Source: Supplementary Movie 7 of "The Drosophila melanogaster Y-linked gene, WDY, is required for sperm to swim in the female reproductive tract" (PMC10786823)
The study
The authors made CRISPR mutants of WDY, a gene on the Drosophila melanogaster Y chromosome, and compare sperm from mutant and control males in successive regions of the male and female reproductive tracts.

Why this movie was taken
It is the control recording for one region of the male tract, the seminal vesicle; a matching movie shows WDY mutant sperm. Sperm heads are labelled with Protamine-GFP (shown in grey, bright on black); sperm tails are not labelled. The tract was dissected from a male and mounted in 15 µl PBS, with spacers so that the coverslip did not compress the tissue. Single panel, filmed by screen recording of the preview window of an Echo Revolve microscope and converted to a constant 60 frames per second, so many successive frames are repeats. Which of the control lines was used is not stated. No clock or scale bar is visible in the frames supplied.

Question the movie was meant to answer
What movement, if any, do control sperm heads show inside the seminal vesicle, individually and together?

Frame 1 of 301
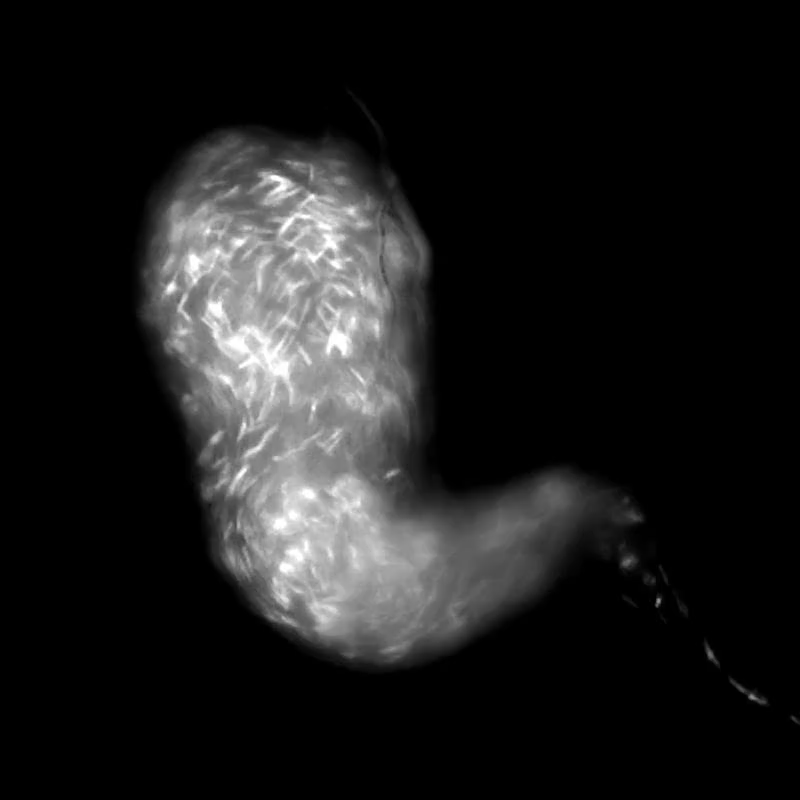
The seminal vesicle is the male's sperm store: a sac lined by epithelium and wrapped in muscle, which receives mature sperm from the testis and releases them toward the ejaculatory duct at mating. Each sperm is a needle-shaped nucleus on a tail known to be nearly 2 mm long, so thousands of tails must fold and pack together here. Protamine replaces histones as the nucleus condenses, so Protamine-GFP marks only the heads; the tails that drive them, powered by axonemal dynein, fill the space unseen. Head movement is therefore our readout of tail beating, although muscle contraction could also shift the contents. The control shows what normal stored sperm do, against which WDY mutants can be judged.

This vesicle is full. In its broad end, rod-like heads cross at many angles, singly and in small clusters, whereas heads in the narrower middle lie more nearly parallel and those at the bend follow the curved wall, suggesting that neighbouring tails align locally. The haze is probably mostly heads at other depths. Beyond the tapering end, a few heads lie end to end in a thin strand, probably a narrow duct, though which one is unclear. One frame cannot show whether the sperm are beating.

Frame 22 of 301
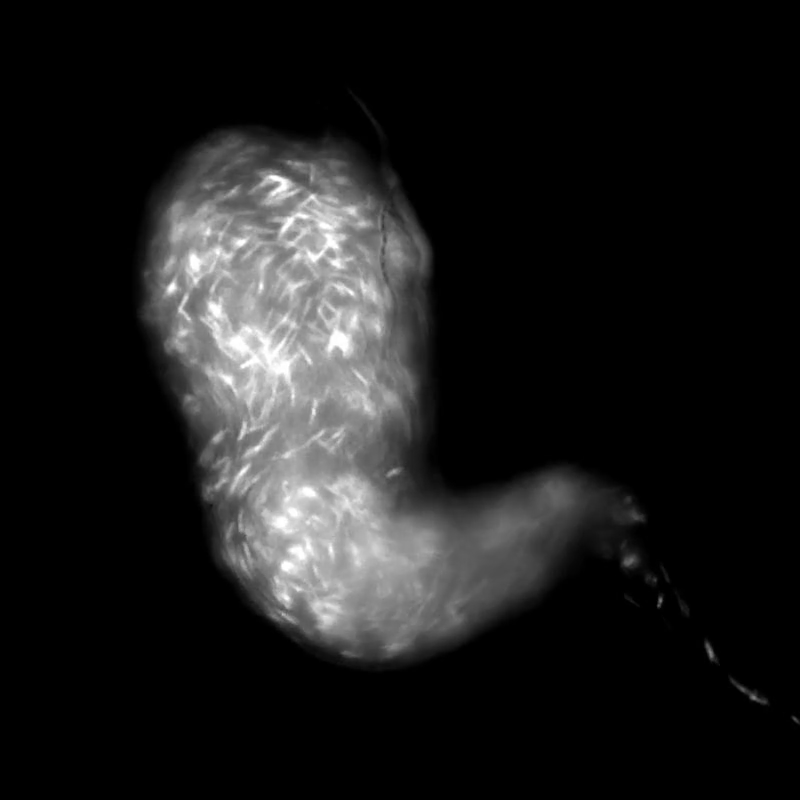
The stored sperm in the bend shift slightly and together over this interval, which lasts about a third of a second if playback is real time. Heads there move in one direction, toward the inner side and the tapering end, by less than a tenth of a head length, while heads in the broad end keep nearly the same crossings and angles and move still less. Since neighbours travel together, the tissue itself is probably moving a little, through weak muscle tone or a pull from an attached organ; the broad end stays nearly in place, which argues against drift of the whole preparation.

On top of this shared shift, small groups inside the bend change their pattern: dim heads become distinct and form a branching cluster beside a darker gap. Unseen tails may slide or bend beneath them, or the small tissue movement may carry them into focus. No head clearly swims past its neighbours, as would fit tightly packed tails, though this short stretch cannot test it. The heads in the thin duct barely shift and do not advance along it, so sperm are not visibly being released.

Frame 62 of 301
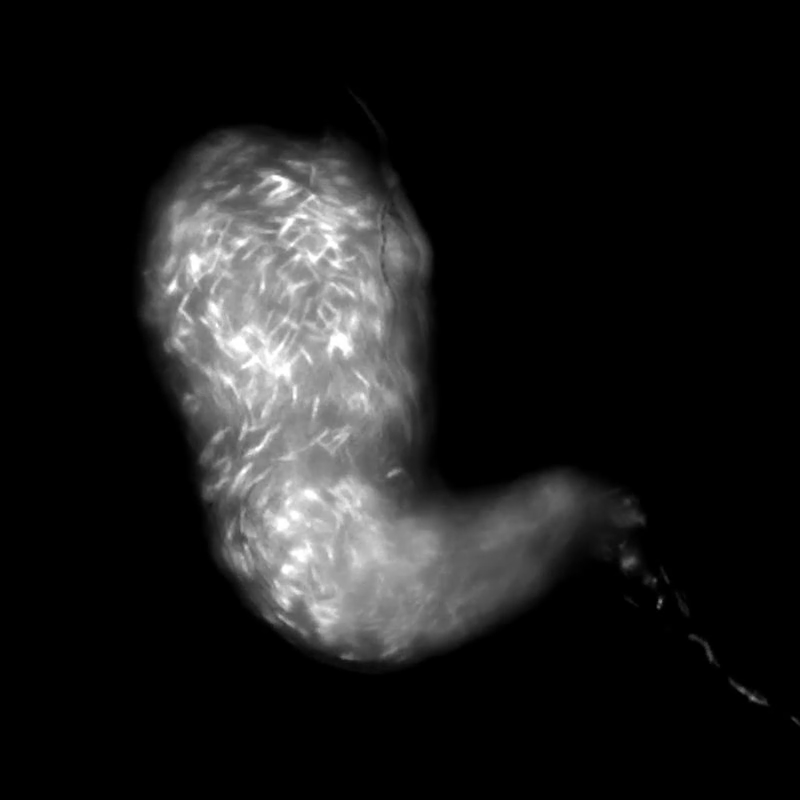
Some control sperm now show motion of their own, which makes passive drift a weaker explanation for them. Late in this interval, a head in the thin strand beyond the tapering end, short and compact before, becomes a longer, curved profile reaching back toward the vesicle, while the next heads along the strand almost hold their places. Probably one of two overlapping heads slid out, or a single head straightened into focus. A muscle squeeze should have carried its neighbours too, so tail beating is the likelier cause. The movement is toward the vesicle, so it is not release.

Inside the sac, the clearest movement is shared rather than individual. The bend swings outward: its outer wall and the heads behind it shift together by more than a tenth of a head length, while the top of the broad end stays almost still and keeps its lattice of crossed heads. A wall and its contents moving as one fit weak muscle activity, or a tug from a neighbouring organ, better than beating tails. Heads in the bend also regroup over short distances on top of this shift. No circulating flow appears, and no head inside the sac passes its neighbours.

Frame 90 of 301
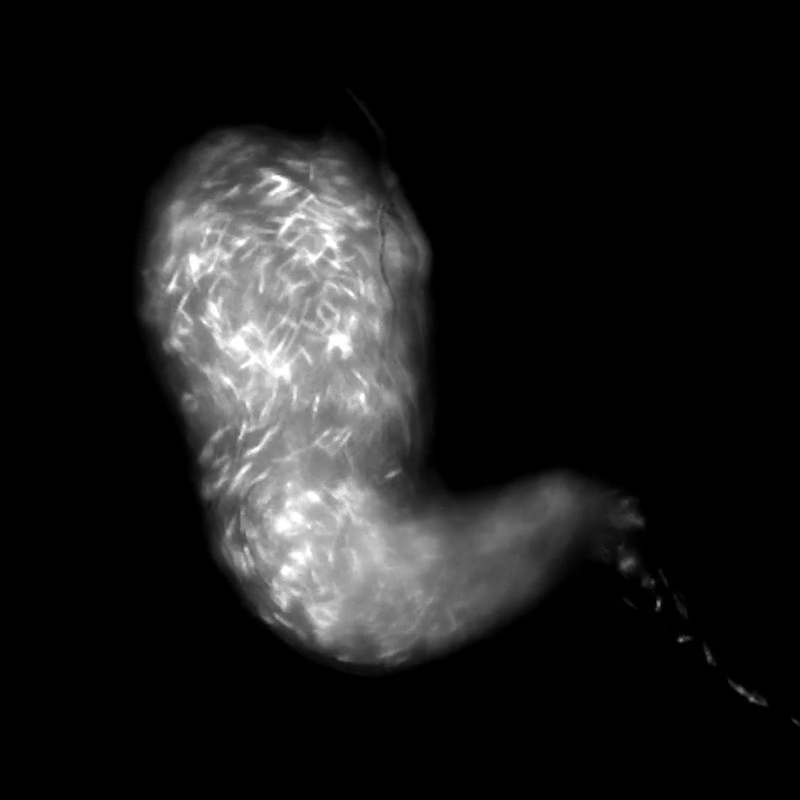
The strand beyond the tapering end now shows one control sperm moving independently of its neighbour. The long, curved profile splits into two: a small, compact head lies nearer the vesicle, while the other stays roughly in place. This supports the earlier suggestion of two overlapping heads, one sliding out, over a single head straightening. The separation happens quickly, early in the interval, and then the freed head creeps only slightly further. Such an advance by one head, while those further along the strand shift only slightly and together, fits an active tail pulling or pushing it better than flow or a duct contraction. Its shortened profile probably means it has tilted out of the focal plane.

Inside the sac, the bend finishes its outward swing and pauses. Its outer wall and the heads inside it reach their furthest point shortly before the end of the interval, still moving together, while the broad end stays in place and keeps its crossed lattice. The shared displacement remains a small fraction of a head length, so it stretches the bend gently without driving sperm along it. A few heads within the clusters also change angle or sharpness, probably as tails beneath them bend.

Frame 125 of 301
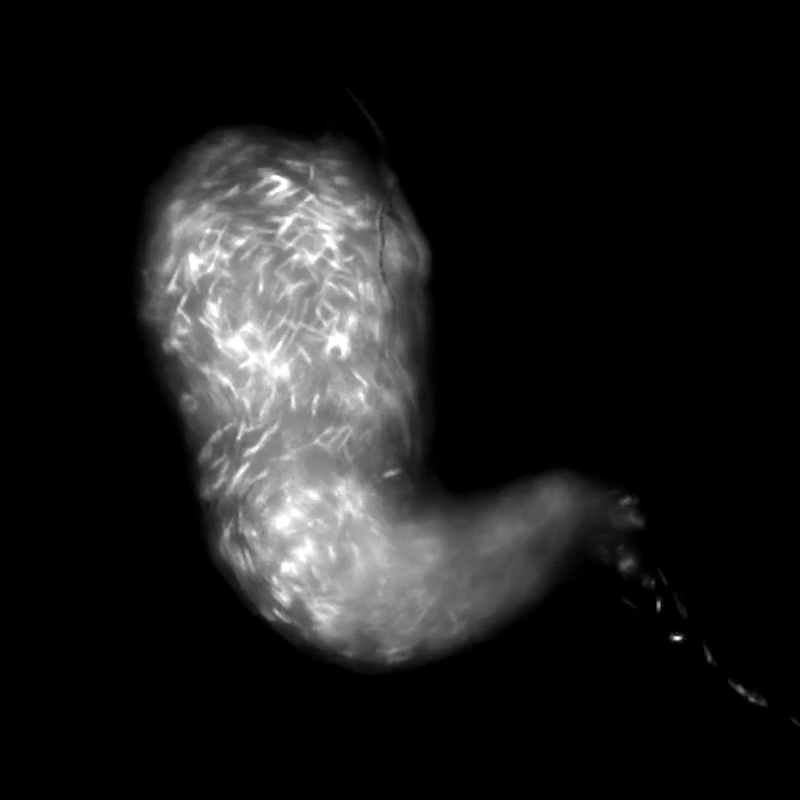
The freed sperm in the strand keeps moving alone, but slowly: its head creeps about a fifth of a head length further toward the vesicle, and its dim profile becomes a compact, intense spot while the heads beyond it stay put. A needle-shaped nucleus seen nearly end-on stacks its Protamine-GFP along the line of sight, so the head has probably tilted upright, as suggested earlier, though a return to focus may add to the gain. Its unseen tail probably turns it by bending. After the quick separation, this slow creep suggests that its progress is intermittent, perhaps held back by the duct wall or its own long tail.

In the sac, the bend now swings back. Its outer wall and the heads behind it return together over half a second, undoing most of the earlier outward shift, while the top of the broad end hardly moves. A slow push and return of wall and contents suggests weak muscle activity in or next to the vesicle rather than the summed beating of tails. Clusters in the bend keep their identity as they are carried, although individual heads within them fade or sharpen. No head inside the sac travels on its own.

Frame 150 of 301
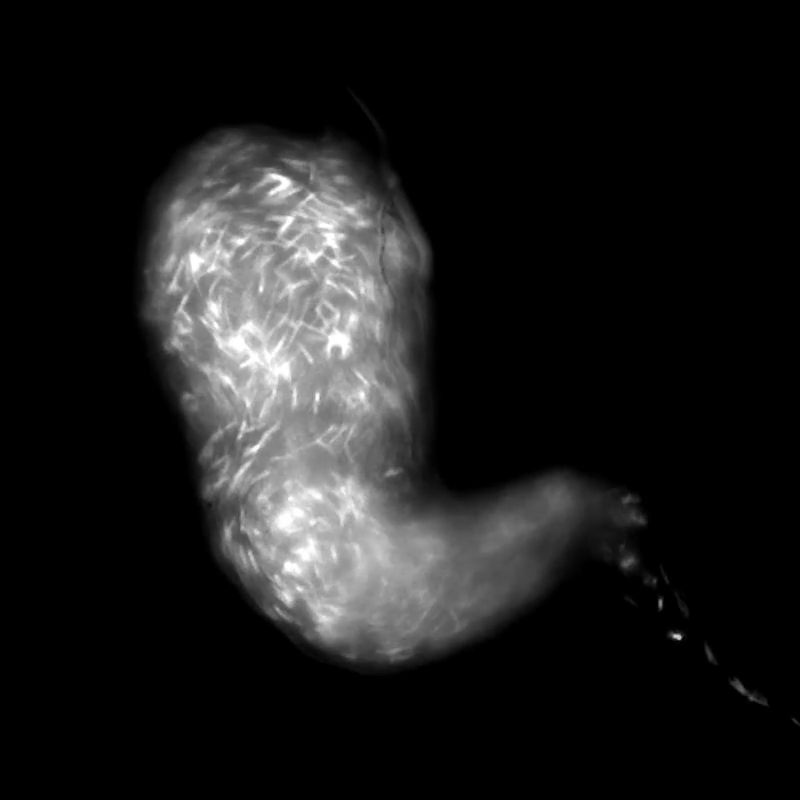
The bend of the vesicle deforms again, and its stored sperm move with it as a local group. The side of the bend's outer wall draws inward by about a tenth of a head length or slightly more, and the heads behind it shift the same way, toward the tapering end. Wall and contents moving together favour a gentle local contraction, or a pull on the sac from an attached organ, over tails acting alone. In other dissected Drosophila tracts, vesicle muscle shows weak, seemingly random contractions (PMC12788803), which would fit.

During this shift, hazy heads at the bend's inner edge gradually resolve into a branching cluster, and darker gaps open beside it. Bundled tails may slide beneath this patch, or the deformation may bring the heads into focus. Heads in the broad end keep nearly the same crossings and sharpness, so focus has not changed across the whole vesicle.

The freed sperm in the strand has almost stopped advancing. Its compact spot gains a dim extension on one side, probably because the head is rocking back from its upright tilt. This pause supports intermittent progress; neighbouring heads shift only minimally, with no sign of release.

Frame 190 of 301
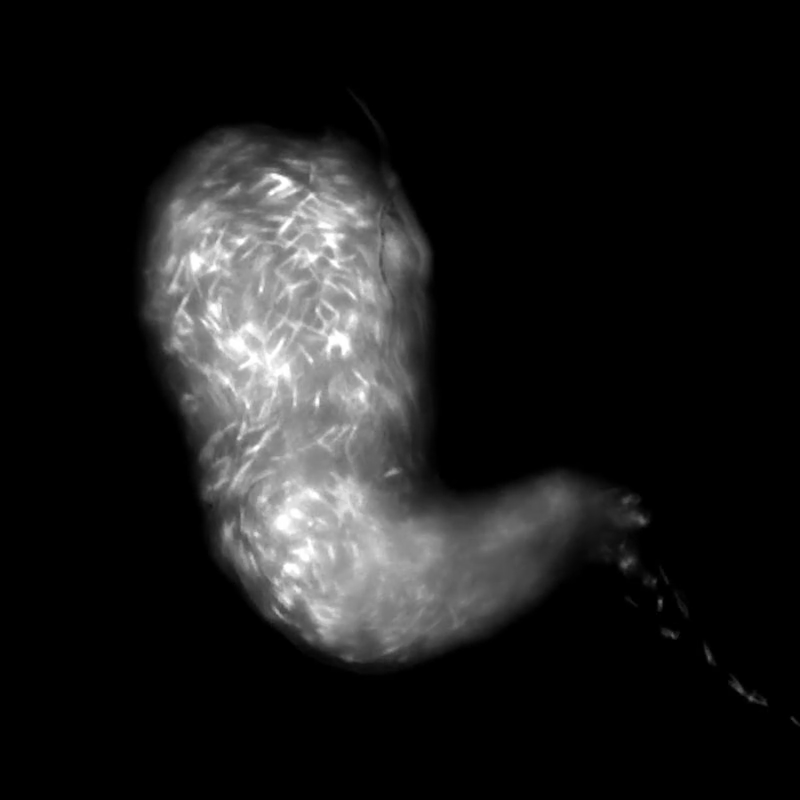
The bend partly recovers its shape while small groups of its sperm keep rearranging. Parts of the outer wall that had drawn in now move some way back out, and the heads behind them follow by less than a tenth of a head length, as expected if a weak contraction or pull is easing. This shared movement is less uniform than before. The branching cluster at the bend's inner edge, which had come into view earlier, softens again, while short, roughly parallel heads become distinct deeper in the patch. Because some heads sharpen as close neighbours blur, tail bundles may be bending or sliding at different depths, though tilting of the tissue as its wall relaxes could do the same. The broad end keeps most of its lattice, with only slight changes in a few heads.

In the strand, the freed sperm's compact spot steadily dims and lengthens, supporting a head rocking back toward flat, though some defocus is possible. Bleaching is unlikely, since its neighbours do not fade similarly. It creeps about a quarter of a head length toward the vesicle, so the earlier stop was a brief pause.

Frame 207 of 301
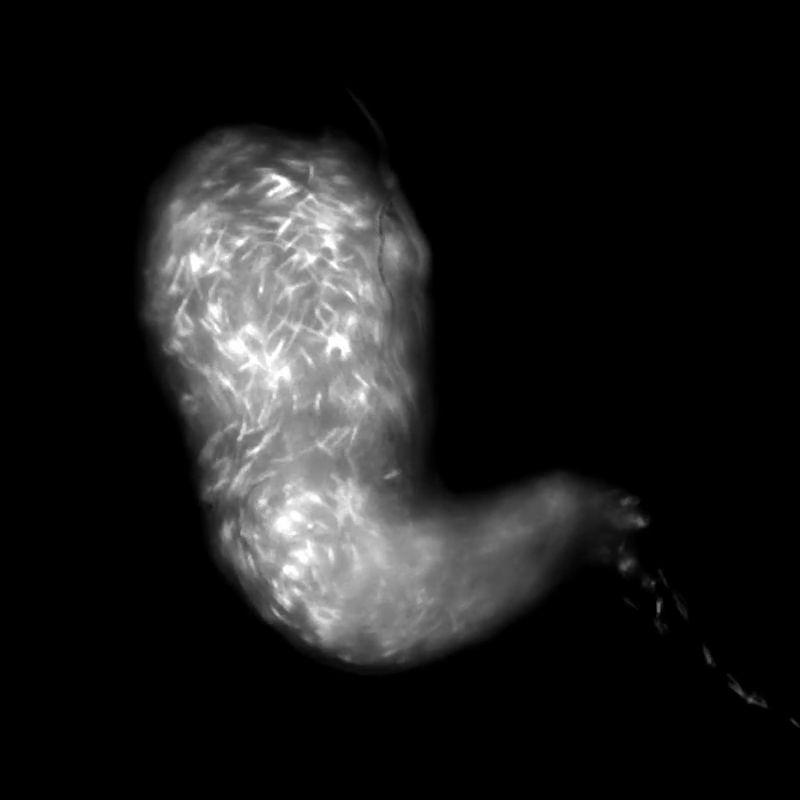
The freed sperm in the strand makes a second quick advance, strengthening the case for intermittent, self-driven progress. In about a tenth of a second, early in the interval, its head moves toward the vesicle by roughly half a head length, swings from lying across the strand to lying more nearly along it, and ends just behind the next head. It then almost stops. The next head lengthens but barely shifts, probably by tilting toward the focal plane, perhaps because the arriving sperm or its tail nudges it. Heads farther along the strand shift slightly the opposite way, so duct contraction or bulk flow did not carry it. Its long tail may build up a bend and then release it, though the tail is unseen.

In the sac, a broader shared movement begins. The lower part of the broad end, the middle and the bend all shift together toward the bend's outer side, by less than a tenth of a head length, while the top of the broad end stays nearly fixed. The outer wall of the bend moves with them, so the tissue is being stretched or pulled, and the sperm inside are carried as passengers. Against this, individual heads change only subtly.

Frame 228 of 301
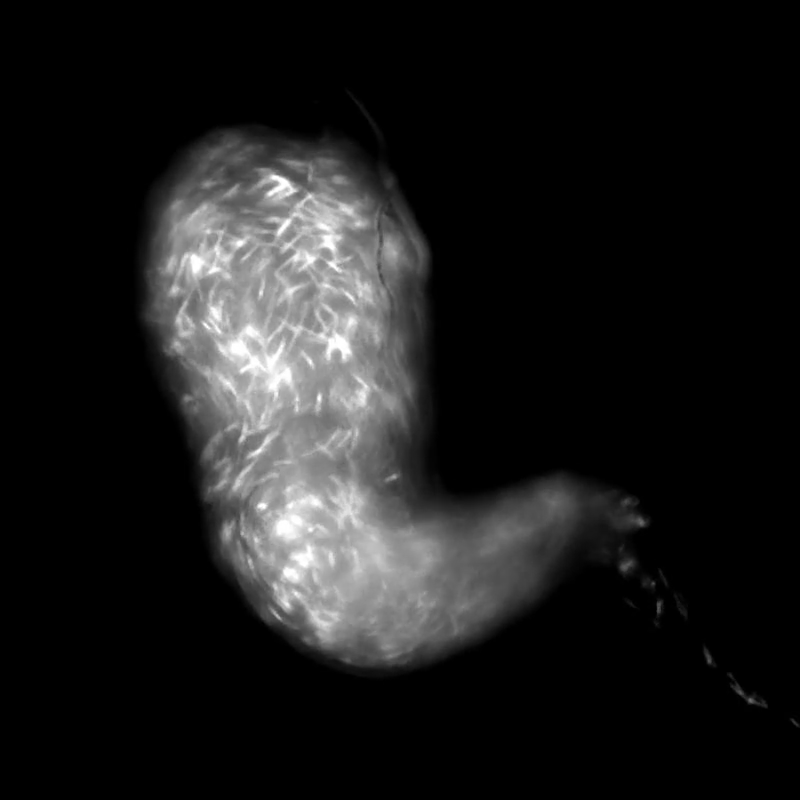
The stored sperm now make the clearest collective movement so far, carried by their container. The lower broad end, the middle and the bend keep shifting together toward the bend's outer side, by up to about a tenth of a head length, and almost every head in these regions moves the same way. The bend's outer wall moves out too, while the top of the broad end stays nearly still. This rules out drift of the whole preparation and does not look like swimming, in which neighbours should move differently. Weak contraction of the vesicle's muscle, or pulling by an attached organ, is more likely. Heads stay beside the same neighbours, so the sperm mass stretches without flowing.

Within this shift, individual changes are small. A head at the upper edge of the bend's patch condenses into a compact spot, probably by tilting upright, and a few short, parallel heads deeper in become more distinct; slight focal change could add to both.

In the strand, the freed sperm makes no third quick advance. Its head stays just behind the next one while its profile becomes thinner and dimmer, probably by turning or leaving focus. This pause supports intermittent movement, with heads farther along still nearly stationary.

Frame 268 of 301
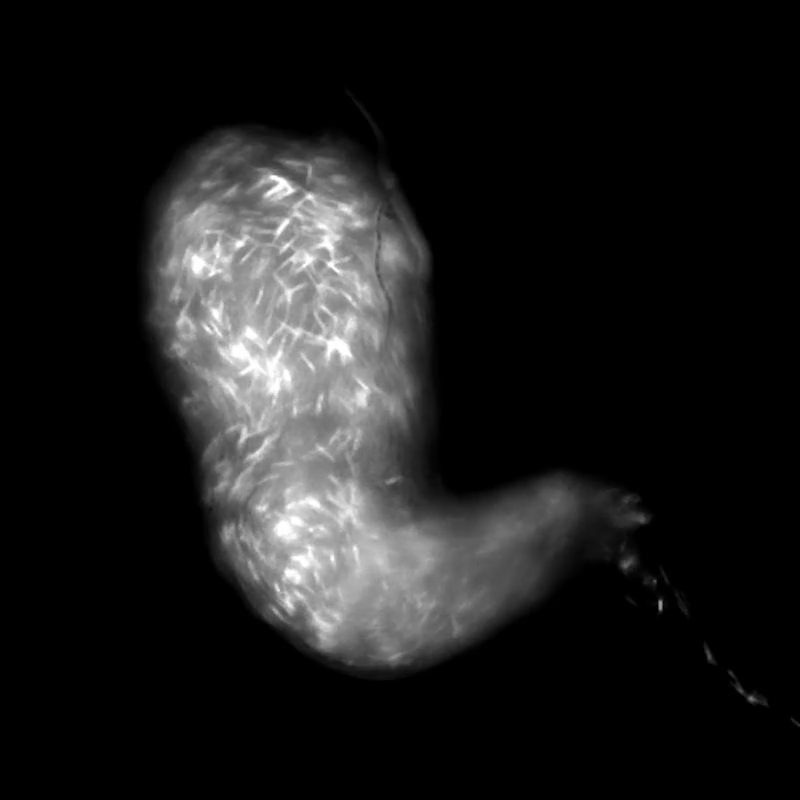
The broad end and middle now rearrange about as much as the bend, so restlessness is no longer greatest there. In the lower and central broad end, crossed heads regroup into new branching patterns, and in the middle a few slanted rods close into a clearer, elongated loop. These local changes differ from neighbour to neighbour, which fits unseen tails bending or sliding past one another, although a slight loss of sharpness means focus may contribute. The lower broad end and middle also continue to shift together toward the bend, while the bend itself has nearly stopped moving outward and holds its displaced position. The isolated head near the inner wall is carried along by this shift without clearly turning. The broad end is thus probably still being drawn after the bend, as in a slow stretch of the sac.

In the bend, the compact spot at the upper edge of the patch spreads and fades, while short heads beside the dense clumps separate more clearly into curved rows.

In the strand, one head of the close pair quickly shortens into an intense spot, then holds, probably after tilting upright. The fainter profile behind it is no longer distinct, so which sperm turned is uncertain. Neither shows a further long advance.

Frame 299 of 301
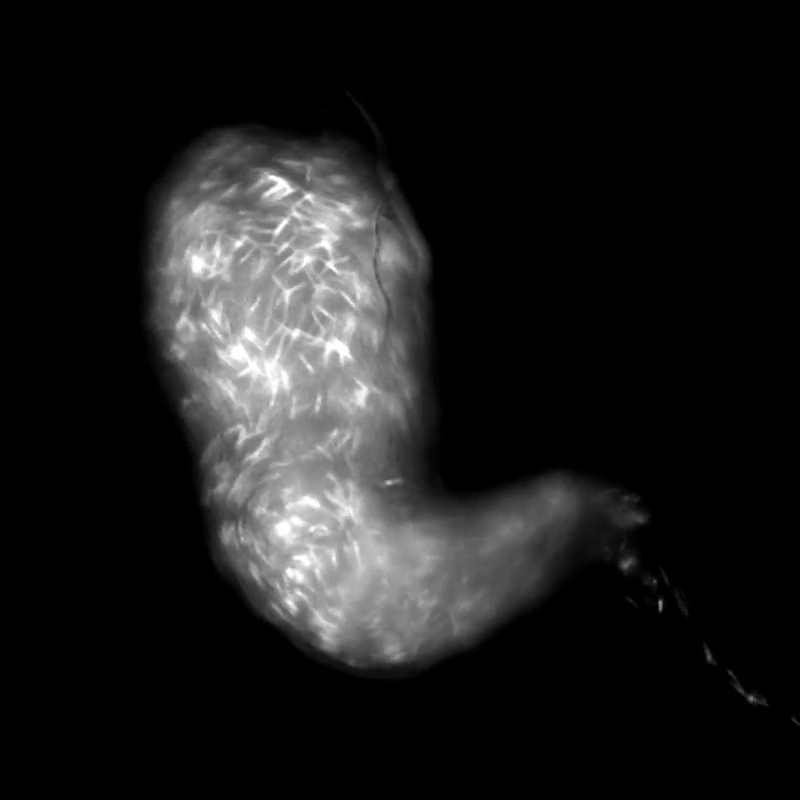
The stored sperm remain restless to the end, turning and regrouping without travelling. In the middle, the small loop of heads opens back toward slanted rods, while the isolated head near the inner wall turns by about ten degrees to lie more nearly across the vesicle, and lengthens and gains intensity. In the bend, short heads beside the dense clump briefly form a small ring and then separate into rods. Unseen tails probably bend or slide beneath each group, though slight focal change could account for some of the sharpening.

The sac also keeps deforming slightly. The bend's contents shift toward the tapering end while the broad end shifts the other way, and the bend's outer wall begins to ease back in places, so the shared movements are not over. Weak muscle tone or pulling by attached tissue remains the likeliest cause.

In the strand, the upright head holds its place and no sperm advances. Overall, this control vesicle shows small individual head movements superimposed on slow, shared shifts of wall and contents, without circulation, and only one sperm clearly travelled on its own, in the strand. That fits motile sperm confined by dense tail packing, although tail beating itself was never seen.

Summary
The seminal vesicle stores mature sperm whose very long tails, unlabelled here, must fold and pack together. Protamine-GFP reports only their heads. Two kinds of movement occur over 301 frames (about 5 s if playback is real time). First, the sac deforms slowly and carries its sperm: the bend swings outward (frames 22-84), returns by frame 125, draws in at its side by frame 150, and shifts outward again (frames 190-230, 3.2-3.8 s), this time with the middle and lower broad end. Each swing is about a fifth of a head length or less, and the top of the broad end barely joins in. Second, individual heads turn, regroup and change sharpness in place, earliest in the bend and later (frames 228-299) in the middle and broad end as well. In the strand beyond the tapering end, one head separates from its neighbour by frame 70 (1.2 s), creeps, and advances quickly again by about half a head length at frames 190-200 (3.2-3.3 s), toward the vesicle. Weak muscle activity, or pulling by attached organs, probably causes the shared shifts; tail beating probably drives the individual movements.

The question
The movie answers partly. Individually, control heads tilt, swing and regroup over short distances, and one travels in the strand. Together, heads in the bend, middle and lower broad end shift the same way with the wall, but keep their neighbours; no circulation or streaming appears. This fits motile sperm confined by packing inside a gently moving sac. Other work finds that sperm from the seminal vesicle beat more slowly than sperm from the mated uterus (PMC3098850). The picture renews only about 12 times per second and tails are unseen, so beating is inferred and fast oscillations would be missed. Nothing here says how WDY mutants differ; that needs the matching movie.

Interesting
1. The strand sperm moves toward the vesicle in bursts, against the slight shift of its neighbours. It may store tail bending and then release it, or swim tail-first, as Drosophila sperm do in the female tract (PMC3098850). Moderately sure it moves itself; unsure how. Labelling tails as well as heads, with fast imaging, would show which end leads.

2. The bend looks much more restless than the broad end, but a good part of that is the shared shift. Once this is allowed for, the bend still changes more early on, yet by the end the middle and lower broad end have changed almost as much. Tail packing or focal depth may explain what remains. Fairly sure of the comparison, unsure of the cause. Tracking heads through z-stacks, before and after dynein inhibition, would test it.

3. The slow swings of wall and contents probably reflect weak, irregular muscle activity, which has been reported in isolated vesicles by calcium imaging (PMC12788803), or pulling by a neighbouring organ. The nearly fixed top of the broad end argues against stage drift. Moderately sure. Imaging muscle calcium together with the heads, or relaxing the muscle, would separate these and show how much head movement remains.

